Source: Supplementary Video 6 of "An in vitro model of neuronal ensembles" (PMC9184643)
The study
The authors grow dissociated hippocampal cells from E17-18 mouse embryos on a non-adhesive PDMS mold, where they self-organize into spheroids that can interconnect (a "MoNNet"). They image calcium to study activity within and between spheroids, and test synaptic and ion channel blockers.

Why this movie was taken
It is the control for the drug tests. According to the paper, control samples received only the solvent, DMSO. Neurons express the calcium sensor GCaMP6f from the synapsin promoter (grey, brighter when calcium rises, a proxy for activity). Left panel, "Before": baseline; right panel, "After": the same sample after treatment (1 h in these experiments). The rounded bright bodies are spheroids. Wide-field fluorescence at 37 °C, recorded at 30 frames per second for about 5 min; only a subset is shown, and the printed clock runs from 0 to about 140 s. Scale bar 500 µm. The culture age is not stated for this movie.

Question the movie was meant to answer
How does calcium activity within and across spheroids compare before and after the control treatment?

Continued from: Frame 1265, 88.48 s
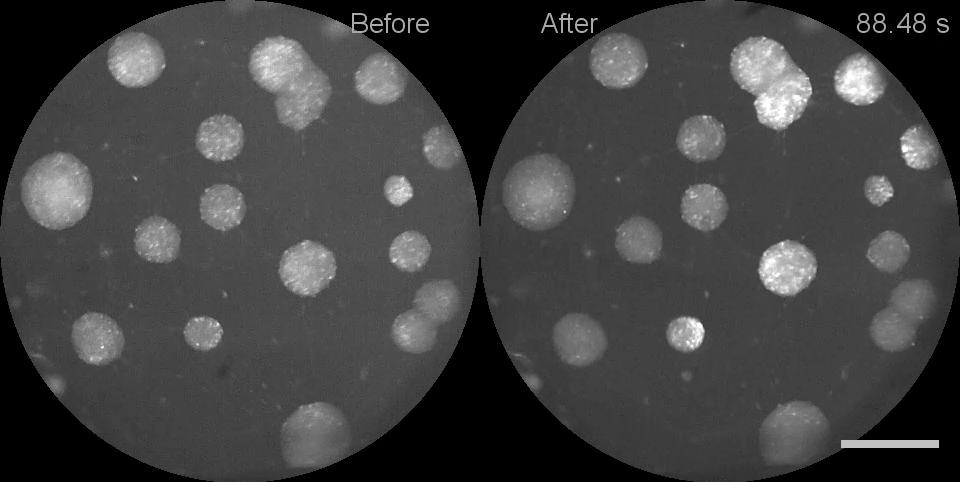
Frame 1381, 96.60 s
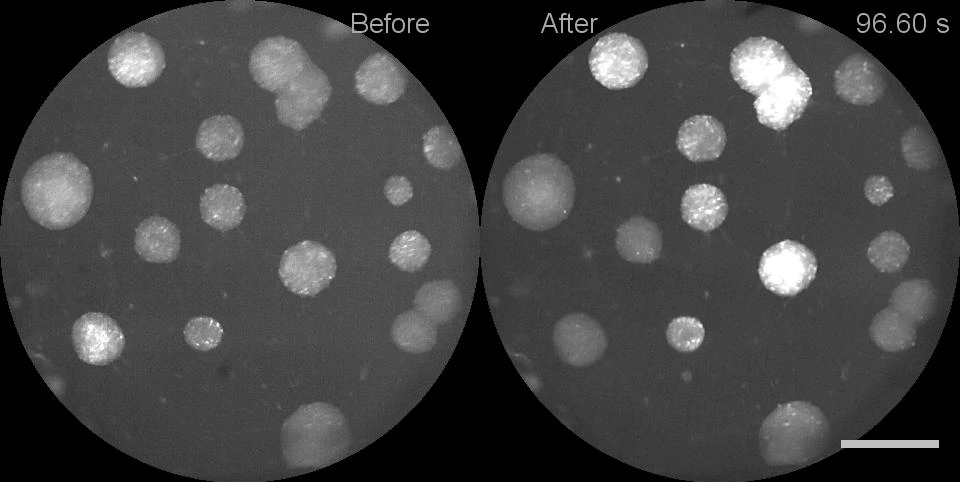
After the DMSO control, the circuits shift into a shared, high-activity state. The fused pair and the larger central spheroid, already bursting, step up together between 92.4 and 93.8 s and rise a little more by 96.6 s; the small lower spheroid joins only the first step. In the trio's second member, a few bright cells and streaks appear from 91.3 s, then most neurons are recruited by 96.6 s, while the first gains a little activity and the third stays quiet. A similar grouping near 24 s also began without the third member, so this repetition strengthens the case for selective wiring or common input. The upper-left spheroid builds from 91 s and steps up with the trio's second member near 96 s, as the right rim spheroid and its upper neighbour fall quiet.

Before treatment, the lower-left spheroid ignites near 89 s, as the right rim spheroid pulses, and sustains its burst while the fused pair winds down. The right rim spheroid pulses at 89.3 and 94.9 s, so its interval is probably less fixed than I suggested. Its tiny neighbour responds weakly at most, again loosening that link.

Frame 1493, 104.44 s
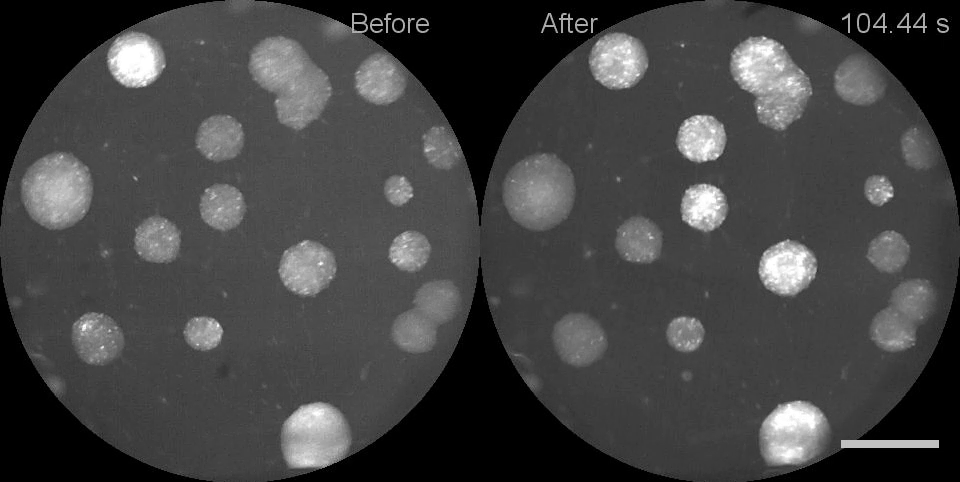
After the DMSO control, the shared state breaks up as excitation moves on. The trio's first member, only weakly active before, is broadly recruited by 100.5 s as its partner climbs further. The third still fires only in scattered cells, supporting selective wiring or common input. The fused pair runs down, its lower member faster, and the central spheroid begins to fade, probably as synaptic depression and potassium currents build up.

The large spheroid near the scale bar goes from a few active cells at 100.0 s to most of its body by about 100.6 s. Inner and outer parts rise together, without the long inner-edge phase of its earlier burst, so its neurons were probably closer to threshold. Before treatment, the same spheroid ignites even faster, within about 0.3-0.6 s after 104.2 s, so this fast recruitment does not require DMSO.

Also before treatment, the upper-left burst intensifies while the lower-left one winds down. The right rim spheroid pulses near 98.6 and 101.6 s, about 3 s apart again, so that interval may be favoured though not fixed. Its tiny neighbour brightens clearly only after the first pulse, consistent with unreliable coupling or coincidence.

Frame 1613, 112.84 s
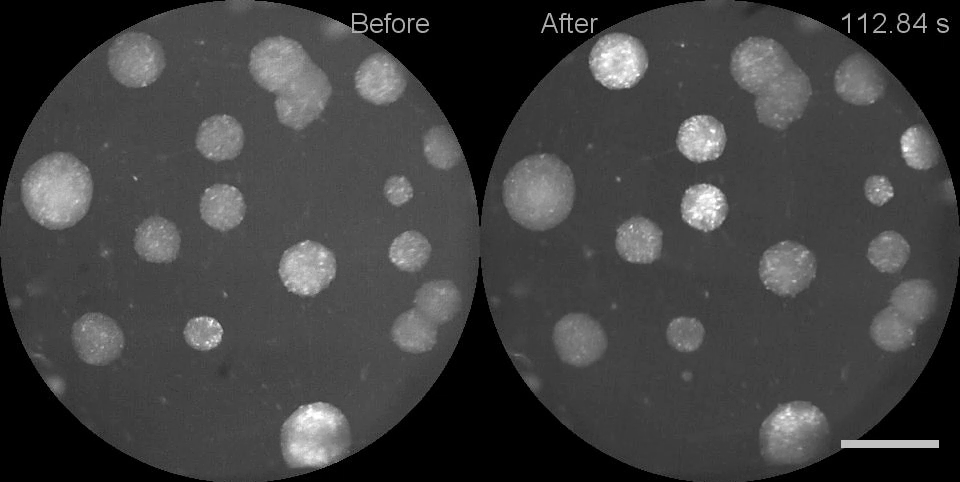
After the DMSO control, the shared high-activity state continues to wind down roughly in the order of recruitment. The fused pair and the central spheroid, active earliest, fall back to scattered cells by 111-113 s. The trio's first two members, recruited later, stay strongly active and only begin to soften after about 110 s, as expected if synaptic depression and potassium currents accumulate within each burst. Their third member gains a little activity but no full burst. The large spheroid near the scale bar retreats to its inner side, as it did in its previous burst. Even though this burst began without a long inner-edge phase, those neurons again outlast the rest, so they probably form a more excitable core. Meanwhile the upper-left spheroid surges at 110 s, and the right rim one fires small, growing pulses from about 107 s.

Before treatment, the small lower spheroid ignites by about 105 s, within a second of the large one near the scale bar, and mainly in the same half as in its earlier flare; it then wanes. That half also leads after DMSO, so its greater excitability is not a solvent effect. The upper-left burst ends, while the central spheroid regains only modest activity from about 106 s. Staggered turnover therefore continues in both recordings.

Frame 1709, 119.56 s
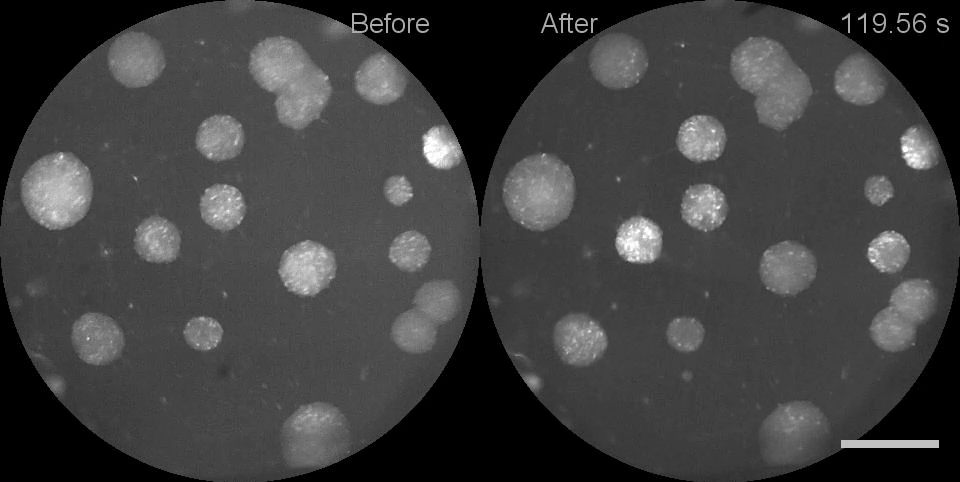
After the DMSO control, the trio's third member finally bursts while its partners wind down. Its neurons build from about 115 s and most are strongly active by 118.4 s, well over 10 s after the other two. It also joined late near 35 s, so delayed recruitment is a repeated pattern, perhaps because weak input must build or local excitability recover. The lower-left spheroid starts to gain activity over the same seconds, while the upper-left burst collapses between 114 and 116.2 s. The right rim spheroid peaks by 116-117 s, and the small one above the touching pair brightens by 119.6 s without that pair, again showing it needs no drive from it.

Before treatment, the large spheroid near the scale bar ends its burst by 117.3 s, its inner side outlasting the rest. An excitable core there therefore does not depend on DMSO. The right rim spheroid pulses near 113.5, 117.3 and 119.6 s, with incomplete recovery before the last, so its intervals vary.

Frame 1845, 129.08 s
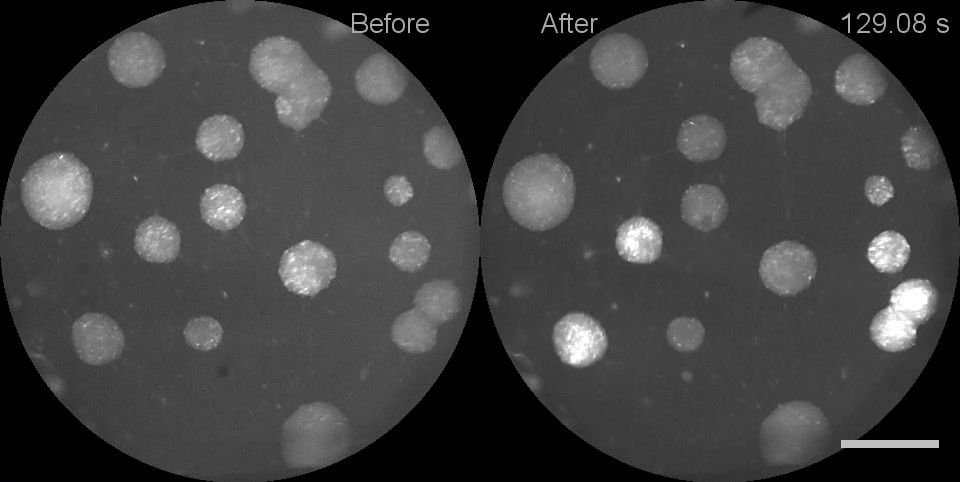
After the DMSO control, the touching right-hand pair bursts again. Both members begin to rise within about 0.3 s near 122.9 s, but the rim-side one is recruited almost fully by 123.5 s. Its partner is only partly active, with scattered bright cells, and climbs in two abrupt steps, near 126.8 and 129 s, to match it. Near 55-60 s the partner waited 3-4 s before igniting. The contact or a common input can therefore act at once, while full recruitment of the partner still takes several more seconds, probably as recurrent drive accumulates. This time the small spheroid just above is strongly active by 121.2 s, before the pair, so any influence between them could run either way.

The lower-left spheroid intensifies and the trio's third member stays active, while its partners fall from scattered firing to near quiet, again ending in order of recruitment. The right rim spheroid, sustained until 126 s, is waning by 127.4 s.

Before treatment, the pair stays dim and the right rim spheroid's pulse collapses within 2-3 s, so it supports both brief and sustained bursts. The tiny neighbour fires only weakly afterward. The fused pair's lower member lights a focus by 129.1 s, at the corner that flared near 55 s.

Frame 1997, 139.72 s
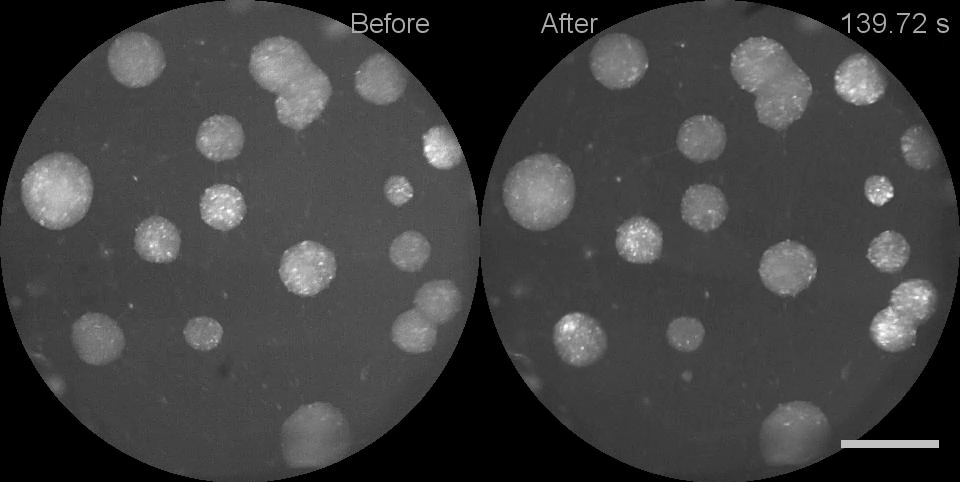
After the DMSO control, the right rim spheroid and its upper neighbour burst within about a second of each other. The neighbour starts climbing near 136.4 s and the rim spheroid jumps at about 137.3 s, similar to their joint rise near 87 s, so shared input or coupling is more likely. The rim spheroid is largely quiet by 139.7 s while its neighbour stays active, so endings remain local. The tiny spheroid brightens only then, which may be coincidence because it fires every few seconds.

Elsewhere after DMSO, the lower-left spheroid, the trio's third member and the touching pair run down, the pair's rim-side member faster than its partner. The small spheroid above, active before them, has already faded to scattered cells, probably through synaptic depression and potassium currents.

Before treatment, the right rim spheroid bursts twice, near 135 and 138 s, without its upper neighbour, so they are not bound together. The fused pair's edge focus dies by 132.7 s without spreading, probably below recruitment threshold.

Staggered, locally ending bursts thus persist in solvent.

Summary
Each spheroid holds a recurrent network of hippocampal neurons. Sparse firing can grow into a population burst, reported as GCaMP6f brightening, which probably ends through synaptic depression, potassium currents and calcium extrusion. Bursts last from about a second to about 40 s. Some neighbours start within a fraction of a second of each other, but most spheroids burst and stop on their own schedules.

Before treatment, the fused pair, its rim-side neighbour and the central spheroid were active at the start. Activity then moved to the trio (from 10 s), the large left spheroid (26-53 s), the central spheroid again (from 42 s), the fused pair (67 s), the touching right-hand pair (72 s), the lower-left spheroid (89 s) and the large one near the scale bar (104 s).

After DMSO, the touching pair was active first. Many spheroids were then active together at 24-38 s. The large left spheroid burst from 44 to 84 s, the touching pair again from 55 and 123 s, and a second group, including the fused pair and central spheroid, at 92-100 s. By 139 s the lower-left spheroid, the trio's third member and the touching pair were running down.

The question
The movie answers this partly. Within spheroids, sparse firing and population bursts occur in both recordings; across spheroids, staggered bursting with occasional co-activation persists after an hour in solvent. Frames at 0, 68.88 and 139.72 s show different subsets active in each. Activity was not unchanged, however. Taking a spheroid as active when it is 30% above its own low level, about 5.5 of 17 were active at once after DMSO against 3.1 before, and all 17 spent longer active. Mean pairwise correlation stayed near zero (0.06 before, 0.04 after). By contrast, in the paper's bicuculline movie (Supplementary Video 5), correlation rose from 0.41 to 0.95, with whole-field bursts about every 6 s. So solvent did not impose global synchrony, but more activity alone should not be credited to a drug. Slow drift, spontaneous variation or handling could explain the rise; in slices DMSO lowered CA1 firing (PMC3960278). This is one sample and about 140 of 300 s, and clipped brightness at burst peaks hides their true size.

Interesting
First, recruitment between spheroids can be fast or slow across the same contact. The touching pair ignited within 0.3 s at baseline (72 s), but after DMSO the partner lagged 3-4 s once (55-59 s), and later started together yet filled in over 6 s (123-129 s). Four spheroids also stepped up within 0.3 s at 24.6 s. Local readiness may decide whether incoming spikes ignite a burst. Confidence is high for timing, low for causation. Stimulate one member optogenetically at different delays after its partner's last burst, then cut the contact.

Second, some spheroids may contain a persistent excitable side. In the large one near the scale bar, the inner side outlasts the rest in both recordings (43, 113 and 117 s), though it led only one burst. In the small lower one, the same half dominates before and after DMSO. Confidence is moderate, since focus and sensor expression may contribute. Use volumetric imaging, local silencing and GABA-A blockade.

Third, many spheroids burst again after about a minute. After DMSO, fourteen repeated their burst 56-89 s later, in nearly the same order. In hippocampal microcultures, evoked bursts 5 s apart are shortened but intervals above 35 s allow recovery (PMC4446271), so slow recovery of synaptic resources may set the pace. Two cycles are too few to call it a rhythm. Record for longer, and trigger early bursts to see whether they are shortened.

